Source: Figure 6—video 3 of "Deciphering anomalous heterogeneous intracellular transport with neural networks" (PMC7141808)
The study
The authors train a neural network to estimate, from short stretches of a track, how persistent (tending to keep direction) or anti-persistent (tending to reverse) the motion is. They apply it to tracked endosomes (labelled with GFP-Rab5 or GFP-SNX1) and lysosomes in living MRC-5 cells, a human lung fibroblast line.

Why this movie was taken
It is the lysosome example, one of three movies, one for each organelle type. The cell is stained with Lysobrite (LysoBrite Red), a dye that marks lysosomes, shown here in greyscale as bright on dark. No drug treatment is described. Single panel, no track overlay, no printed clock or scale bar. Live fluorescence microscopy, 100x objective, 37 °C. Field of view 62.88 µm by 62.88 µm (600 × 600 pixels, about 0.105 µm per pixel). Playback is in real time; the methods describe streams of 20 ms exposures for 17 s, but the file has 363 frames, so the exact interval between its frames is unsure.

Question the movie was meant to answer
How do lysosomes move over seconds, and does their motion depend on where they are in the cell?

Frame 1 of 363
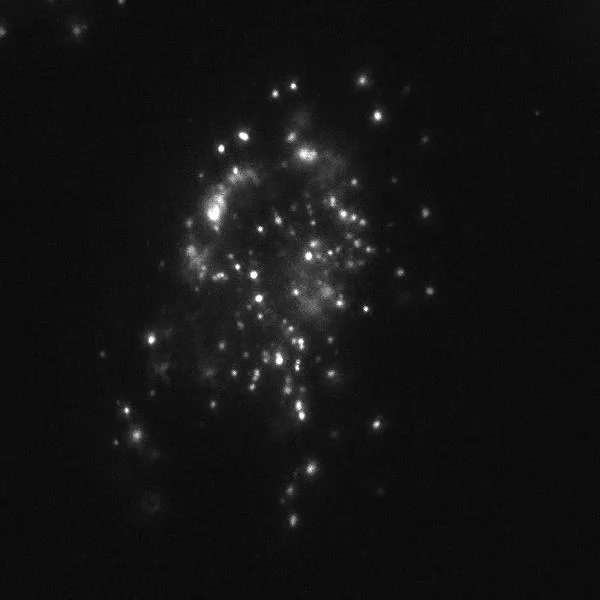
This lung fibroblast is sorting and degrading cargo in its lysosomes, acidic organelles whose position is set by a contest between motors and tethers. In mammalian cells generally, dynein (recruited for example through Rab7 and RILP) carries lysosomes along microtubules toward the cell centre, while kinesins (through BORC and Arl8) carry them outward. Contacts with the ER, actin and the crowded cytoplasm hold them in place between runs. A single lysosome should therefore alternate between directed runs, which are persistent, and confined jiggling, which is anti-persistent. The experiment asks how often each occurs and whether that depends on location in the cell.

At the start, the population is strongly central. Lysobrite marks dozens of separate lysosomes in the middle of the cell and dense, unresolved clusters in an arc that probably follows one side of the nucleus, although neither nucleus nor cell edge is labelled. Farther out, lysosomes are sparse and mostly single. Below the central group, several line up in short files pointing toward the periphery, as they would if they shared microtubule bundles, but this is a guess. The hazy patches are probably lysosomes above or below focus. One frame cannot show which lysosomes are moving.

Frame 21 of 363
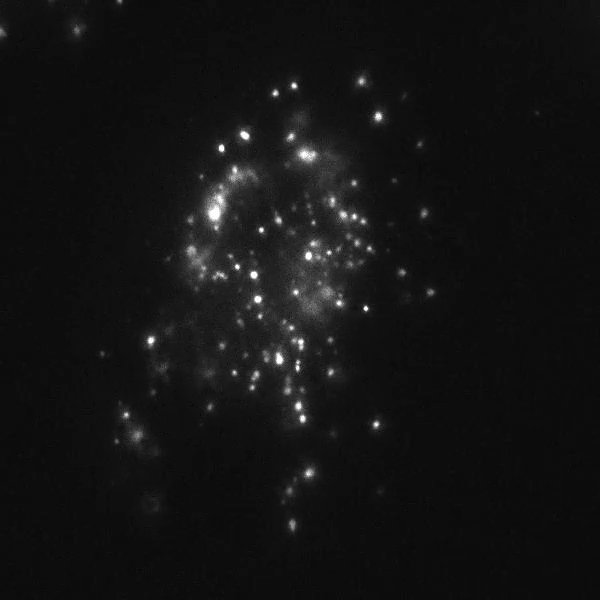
Most lysosomes stay held in place while a minority, mostly toward the periphery, shift by a few tenths of a micrometre up to about one. The central lysosomes and the clusters along the arc keep almost the same arrangement, as expected if tethers, crowding or opposed motors confine them.

Beyond the lower files, two bright lysosomes each move outward by about 0.5 µm, while a dimmer one between them barely moves and a very faint one beside it also steps about 0.5 µm outward. That rules out drift of the whole cell and fits individual transport, probably by kinesin. On the upper outer side, two faint lysosomes, one at the far edge and one somewhat nearer the cell body, each travel 0.7–0.8 µm toward the centre, the direction expected of dynein on outward-pointing microtubules.

So both directions are in use at once. If these frames span roughly a second, the speeds fit motor transport, but such short steps cannot yet prove persistent runs. The mobile outer lysosomes hint at a dependence on position.

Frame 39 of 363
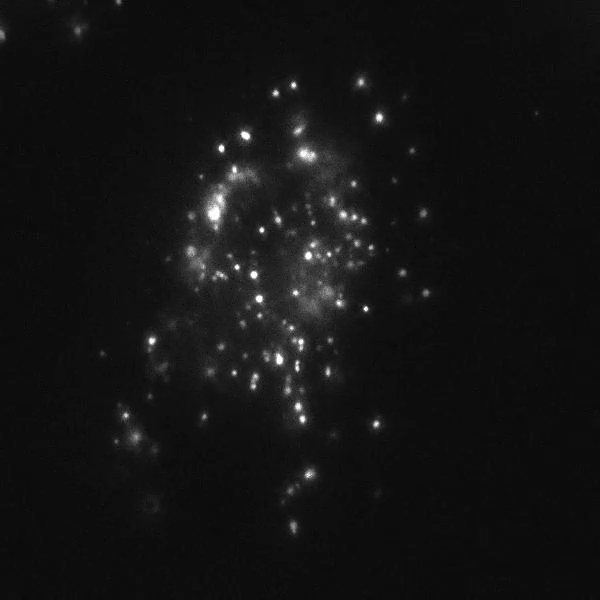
Some lysosomes are now making sustained directed runs rather than isolated steps, as expected when one set of motors wins for a stretch of microtubule. Of the two faint inward movers on the upper outer side, the one nearer the cell body goes about another 1.1 µm the same way, advancing steadily without reversing, so dynein is its probable motor. The one at the far edge has stopped, although it lies only a few micrometres away. Below the central group, a lysosome left of the files travels about 1.2 µm outward, probably by kinesin. Near the dense upper cluster, another moves outward by about 1 µm and ends elongated along its path, perhaps stretched by its motors or accompanied by an unresolved neighbour.

Beyond the lower files, the two bright lysosomes that stepped outward earlier now barely shift, as though paused, while the very faint one beside them gains about another 0.7 µm. So a single lysosome can switch between transport and holding within tens of frames. The arc and most central lysosomes remain confined, but the runner beside the upper cluster shows that mobility is not confined to the far periphery.

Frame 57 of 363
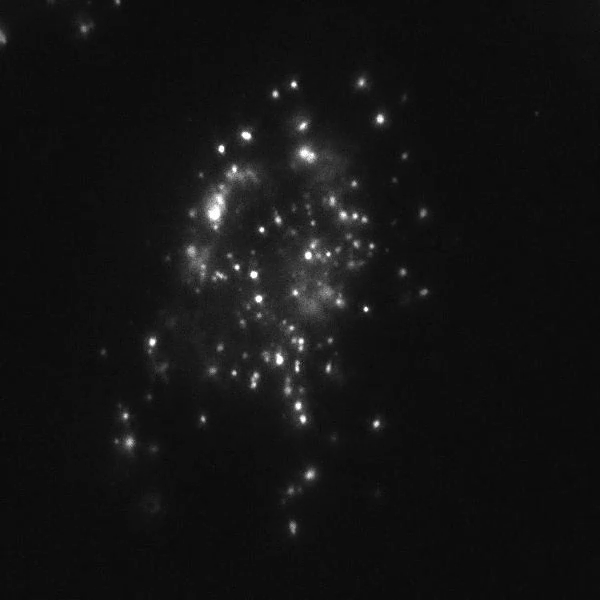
Directed transport continues in a few lysosomes while the rest stay held, and some of it comes in bursts. In the outer group on the lower left, a blurred lysosome travels about 0.8 µm outward, making most of that distance in the first third of the interval before nearly stopping. It also sharpens, so it probably moved in depth towards the focal plane as well. Kinesin pulling until it detached, or until a tether or opposing motor caught the lysosome, would explain this.

The inward runner on the upper outer side behaves differently: it gains about another 1 µm the same way at a nearly even pace, without a visible wait, as expected of dynein staying engaged. The fainter lysosome at the far edge remains held, so this run is not a movement of the whole region.

The earlier outward runner left of the files now creeps only about 0.3 µm, while the one beside the upper cluster advances about 0.8 µm further and rounds up, as if less stretched. The arc and most central lysosomes keep their arrangement, so position still seems to matter.

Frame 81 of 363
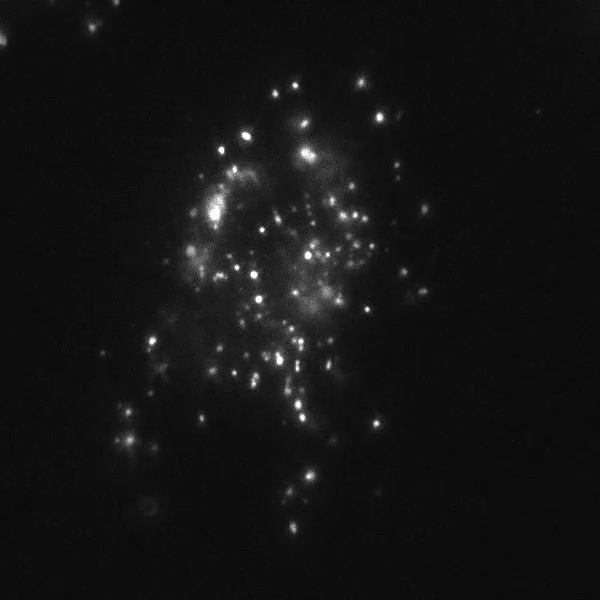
Transport intensifies at the upper outer edge, where the far edge lysosome, held for the last few dozen frames, restarts and moves about 2 µm toward the cell body with no reversal. Dynein has probably re-engaged, since random jiggling would rarely keep one direction over so many frames.

Nearer the centre on that side, the runner that never paused travels about another 1.2 µm inward, somewhat faster in the second half. It ends close to a neighbour that shifts only slightly, so sharing a microtubule is possible but unproven. Beyond the lower files, the very faint lysosome makes an outward run of about 1.2 µm while the bright lysosomes beside it hardly move.

In the lower left group, the lysosome that burst outward has stalled while the one next to it steps about 0.5 µm inward. Transport is therefore controlled lysosome by lysosome. The arc and nearly all central lysosomes stay almost fixed, but one dim lysosome within the central group moves about 0.9 µm past still neighbours, so confinement there is strong, not absolute.

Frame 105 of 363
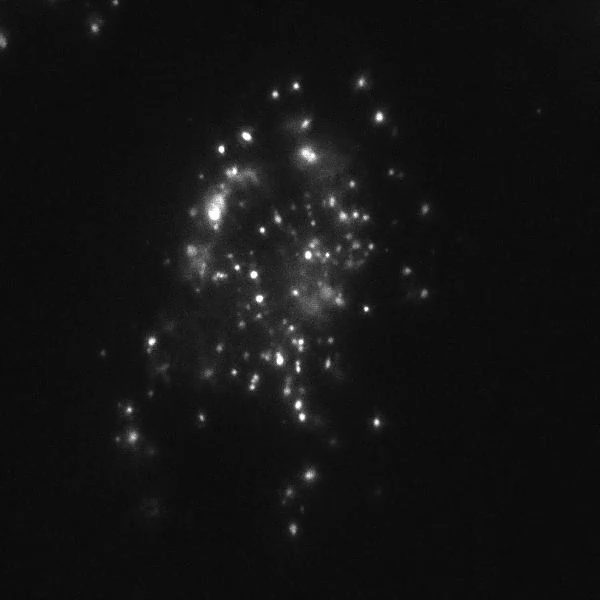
Inward, dynein-type transport on the upper outer side continues, but it still involves only a few lysosomes. The faint lysosome at the edge advances about another 1.8 µm toward the cell body. It dims slightly as it goes, more likely from leaving focus than from losing its acidity.

The second, brighter inward runner gains about 1 µm and draws level with its neighbour, which shifts only about 0.4 µm outward. The pair changes from lying one behind the other to side by side, suggesting that a lysosome can skirt another instead of being blocked.

Long runs are not limited to the periphery. Inside the central group, a dim lysosome moves about 1.4 µm straight past bright neighbours that keep their places, so a motor can still pull a lysosome through this crowded region. Beyond the lower files, the very faint lysosome moves about 1 µm outward, probably by kinesin. In the lower left group, a bright lysosome edges about 0.5 µm inward while a dim companion shifts a similar distance outward, so those neighbours move independently. The arc and most other central lysosomes remain held.

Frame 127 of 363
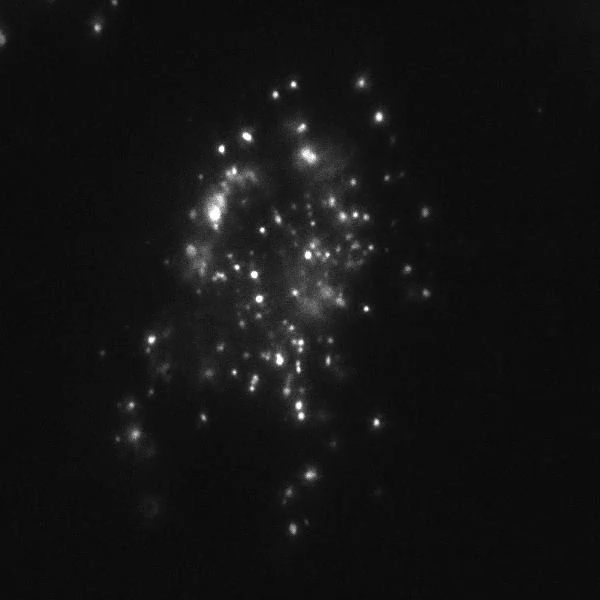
Long-range transport carries on in both directions in a few lysosomes. On the upper outer side, the faint edge lysosome, driven probably by dynein, advances another 0.8 µm inward, less than half its previous gain. Nearer the centre, one of the pair that had drawn level moves about 0.8 µm further inward while the other barely shifts. The pair separates, so the mover was not simply dragging its neighbour along or trapped by it.

Beyond the lower files, the very faint lysosome extends its outward run by about 1.4 µm, as kinesin transport would predict. Within the central group, the dim runner goes about another 1 µm in the same direction, a persistent run through a population that is otherwise held. Next to the upper cluster, the earlier outward runner creeps about 0.5 µm back inward, so its motor balance has probably reversed.

In the lower left group, the two brightest edge inward by 0.4–0.6 µm while a dim companion stays put, which argues against cytoplasmic flow. The arc and most other central lysosomes remain confined.

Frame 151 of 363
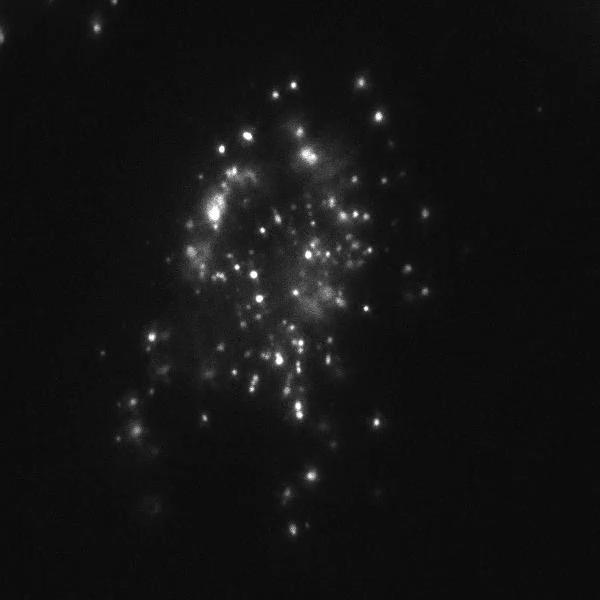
Long-range transport has mostly slowed this interval, with motors making short, unequal steps. On the upper outer side, the faint lysosome that is probably the long-distance runner gains only about 0.4 µm inward, and the leading member of the separated pair about the same. Both keep direction while slowing, as if dynein were pausing or working against a load.

The elongated lysosome beside the upper cluster moves another 0.5 µm inward and rounds up. Its continued inward motion favours a lasting switch towards dynein over a brief slip.

Confinement near the arc is not absolute: a dim lysosome slides about 1 µm along the outer flank of the main cluster, mostly in the first half, while the cluster stays put.

In the lower left group, the two brightest lysosomes again edge inward together by about 0.4–0.5 µm. Such matched steps make a shared cause, perhaps a moving microtubule, more plausible than I suggested earlier, although a dim companion still barely moves.

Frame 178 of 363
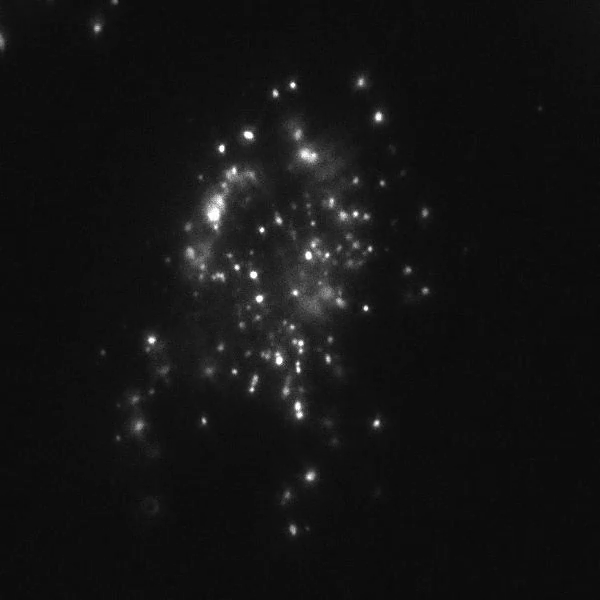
Most lysosomes are held this interval, and the movers advance in small steps, as if dynein and kinesin pull only briefly or against a load. On the upper outer side, the faint lysosome that is probably the long-distance runner gains about 0.6 µm inward. The leading member of the separated pair gains only 0.3–0.4 µm. Neither visibly reverses, so both remain persistent although slow.

In the lower left group, the two brightest lysosomes again shift inward together by about 0.5 µm, the third matched advance in a row. This strengthens the case for a shared track or a moving microtubule. Flow through the whole region is unlikely, because a dim companion hardly moves and a bright lysosome nearer the cell centre edges about 0.35 µm outward.

The dim lysosome beside the main arc cluster, which recently slid about 1 µm, now shifts only about 0.4 µm. The cluster and most central lysosomes keep their arrangement, consistent with lasting confinement there.

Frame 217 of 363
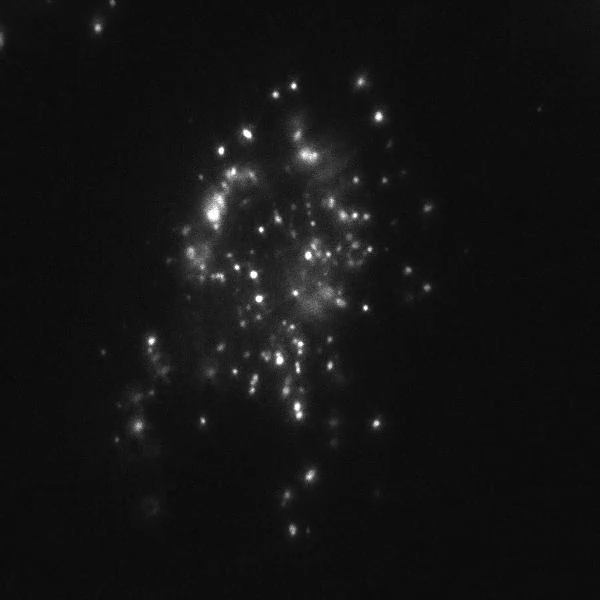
Inward transport lapses on the upper outer side, with no lysosome there making a clear inward run. Both earlier inward runners can still be followed: they stop and then slip back outward by about 0.3–0.4 µm. A lysosome nearby also shifts about 0.5 µm along the cell's flank, but others stay put, so the region as a whole is not drifting. Kinesin taking over, or recoil when dynein lets go, could both explain such small reversals.

An outward mover appears on the lower left side. A lysosome between the arc and the lower left group, almost motionless since the start, sets off and creeps about 0.8 µm toward the periphery, as if a tether had released or kinesin had engaged. Beside the lower files, another lysosome hardly moves at first and then advances outward by about 0.7 µm. The dim lysosome on the arc's flank slides about another 0.5 µm the same way, slowly but persistently.

In the lower left group, one of the matched pair edges another 0.3 µm inward while the other stops, so any shared pull was temporary. The arc clusters and most central lysosomes remain confined.

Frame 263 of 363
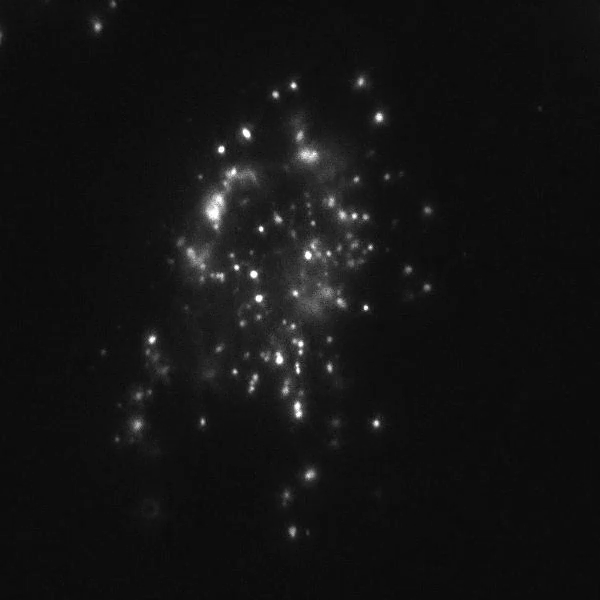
Long-range transport resumes in three lysosomes while nearly all the rest stay held. On the upper outer side, the faint edge lysosome, stalled for several dozen frames, waits about ten frames more and then moves about 2 µm toward the cell centre at a fairly even pace. That fits dynein re-engaging after a stalemate, and it shows that the recent lull in inward transport there was temporary. The other earlier inward runner shifts about 0.4 µm outward, so control still lies with each organelle.

Between the arc and the lower left group, the lysosome that recently set off creeps about another 1.1 µm outward, probably by kinesin. The dim lysosome on the arc's flank slides about 1.4 µm in its earlier direction, also in a fairly even creep. Its persistence over several intervals makes random jiggling unlikely; motors on a microtubule running along the flank would explain it. The adjacent clusters stay put, so confinement there probably depends on each lysosome's tethers and crowding, not on location alone.

Beside the lower files, the earlier outward mover gains little. Most central lysosomes remain confined.

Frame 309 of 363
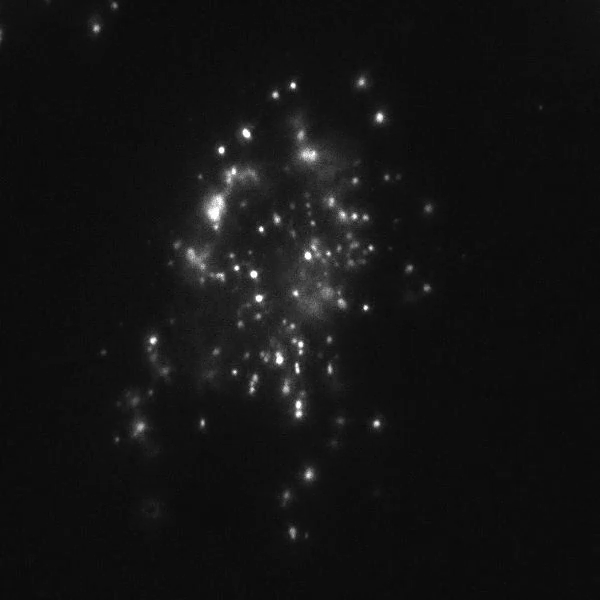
Outward, kinesin-type transport on the lower left side becomes the main activity. A very faint lysosome leaves the string of lysosomes above the lower left group and runs about 3.5 µm outward, reaching the group near the end of the interval. At its fastest it covers about 0.1 µm per frame, roughly 2 µm/s if the file spans 17 s, within the range of motor transport. Between the arc and that group, the lysosome that had been creeping outward speeds up and covers about another 2 µm.

Inside the lower left group, a blurred lysosome moves about 0.6 µm outward as the faint runner draws alongside it, while its bright partner shifts only about 0.4 µm sideways. The two no longer move together, so their earlier matched motion was temporary.

Dynein-type transport on the upper outer side continues as well: the faint edge lysosome advances about another 1.9 µm toward the cell centre, slower than the new outward runner. The lysosome on the arc's flank slows to about 0.4 µm. The clusters, central lysosomes and lower files barely shift, so most remain confined while only a few dim ones make long runs.

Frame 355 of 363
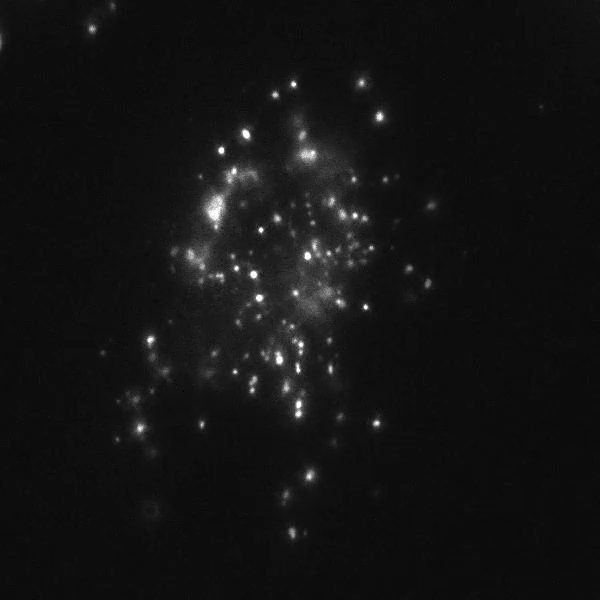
Two lysosomes still make clear runs, in opposite directions, while the rest take short steps or stay held. On the upper outer side, the faint edge lysosome gains about another 1 µm inward, slows, and stops against a bright, stationary lysosome. The neighbour may block it, or dynein may have disengaged there; the frames show no fusion, since the two remain distinguishable. On the outer lower left side, a very faint lysosome that had been nearly still until now suddenly runs about 2 µm outward within some twenty frames and stops again, the burst expected when kinesin engages and then lets go.

Elsewhere on the upper outer side, one lysosome gains about 0.45 µm outward. The lysosome on the arc's flank restarts after a pause and covers about another 0.8 µm, so slow, probably motor-driven transport persists there.

The main arc cluster, the central lysosomes and the lower files keep their positions, as strong tethering or crowding would predict. Several bright lysosomes far from the centre are equally still, so a peripheral position permits long runs but does not ensure them. Motor engagement and tethering of each lysosome probably matter too.

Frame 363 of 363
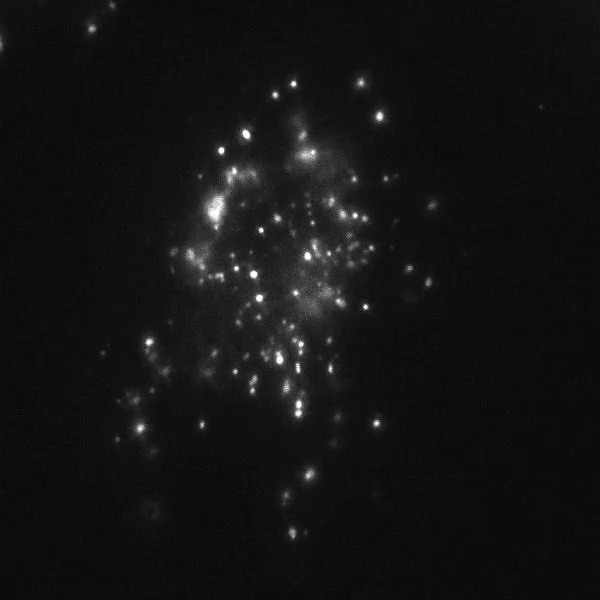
Almost every lysosome stays held over this short final interval, including the arc clusters, the central lysosomes and the lower files. Tethers, crowding or balanced motors therefore confine most of them right to the end. The clearest exception is the topmost bright lysosome of the lower left group, which creeps about 0.3 µm further outward. It nearly matches its previous gain in far fewer frames, so kinesin has probably gained ground there, while the lysosomes just below it barely shift. Near the lower files, a blurred lysosome moves about 0.2 µm, too little to count as transport. The lysosome on the arc's flank has almost stopped, and so have the faint lysosomes that ran in the last interval.

Over the whole movie, most lysosomes were confined and a few, mostly but not only peripheral, made interrupted yet persistent runs both inward and outward. That fits transport controlled at each lysosome, with location affecting the odds. This one cell suggests a position dependence but cannot establish it.

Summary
Lysosome position in this fibroblast reflects a contest between motors and restraint. In mammalian cells, dynein pulls lysosomes inward and kinesins outward, while tethers and crowding hold them. Of about 120 lysosomes that could be followed from frame 1 to 363 (about 17 s if the file spans the described stream), nearly four in five ended within 0.5 µm of where they began. A few made interrupted directed runs.

Two lysosomes on the upper outer side moved inward. One went about 6 µm by frame 151 with hardly a pause, then slipped back slightly and was held. The fainter edge lysosome stepped 0.8 µm, waited until frame 57, went about 5 µm by 151, stalled, then ran nearly 5 µm more from about frame 227 until it stopped against a bright neighbour.

Outward runs were as long. One beyond the lower files covered about 5 µm by frame 129. Another, between the arc and the lower left group, was held for about 170 frames and then covered about 4 µm. A third ran about 3.5 µm into the lower left group before frame 309.

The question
Largely answered for this cell. Over seconds, lysosomes either stay confined or move persistently for a few micrometres, in either direction, and can switch between the two. Lysosomes that ended more than 1 µm away tended to keep direction between successive 20-frame steps, whereas the steps of held ones were uncorrelated. True anti-persistence was not evident at this time scale and may need shorter steps than these compressed frames allow.

Location matters, but only as odds. Median net movement rose from about 0.17 µm in the innermost third to about 0.37 µm in the outermost (rank correlation 0.27–0.42, depending on where the centre is placed). That agrees with other cells, where a fairly immobile perinuclear cloud and a mobile periphery are described (PMC4930482) and an ER tether restricts endolysosomes near the nucleus (PMC8316374). Yet one dim lysosome ran about 4 µm through the still central group (mostly frames 57–127), one travelled beside the arc, and bright peripheral lysosomes stayed still. One cell with no marked nucleus, edge or microtubules cannot establish the rule, and crowding hides some central tracks.

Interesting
1. Several lysosomes waited a long time and then ran: about 125 frames beside the arc, about 170 between the arc and the lower left group, and about 320 on the outer left side. Held and moving states therefore belong to the same organelle at different times. Release of a tether or a change in motor engagement could trigger the switch. Sure of the switch, unsure of the trigger. Brightness did not clearly predict movement, and the first inward runner roughly doubled in brightness as it travelled, probably by entering focus. Size is a doubtful explanation too, since swelling lysosomes did not change their active transport (PMC3908945). Test: image ER contacts and a motor adaptor on the same lysosomes and look for loss of contact before each run.

2. Two bright lower-left lysosomes stepped together only for a while. Their small steps correlated between about frames 57 and 180 (about 0.7), when both moved inward, but not before or after, and a dim companion hardly moved. A bending microtubule or linked membrane could couple them temporarily. Moderately sure. Test: image microtubules and ER together with lysosomes, then depolymerise microtubules with nocodazole.

3. The lysosome beside the arc was held until about frame 125, moved about 1 µm in a burst, then crept about 3.4 µm more with one long stop. After frame 151 it averaged roughly 0.3 µm/s if the file spans 17 s, against about 2 µm/s in the fastest runs. Opposed motors or drag from contacts may load it. Fairly sure of the motion, unsure of the cause. Test: inhibit dynein or kinesin-1 acutely, or loosen ER contacts, and measure its speed. Depleting Arl8 would be ambiguous, because Arl8 also couples lysosomes to dynein (PMC8938451).

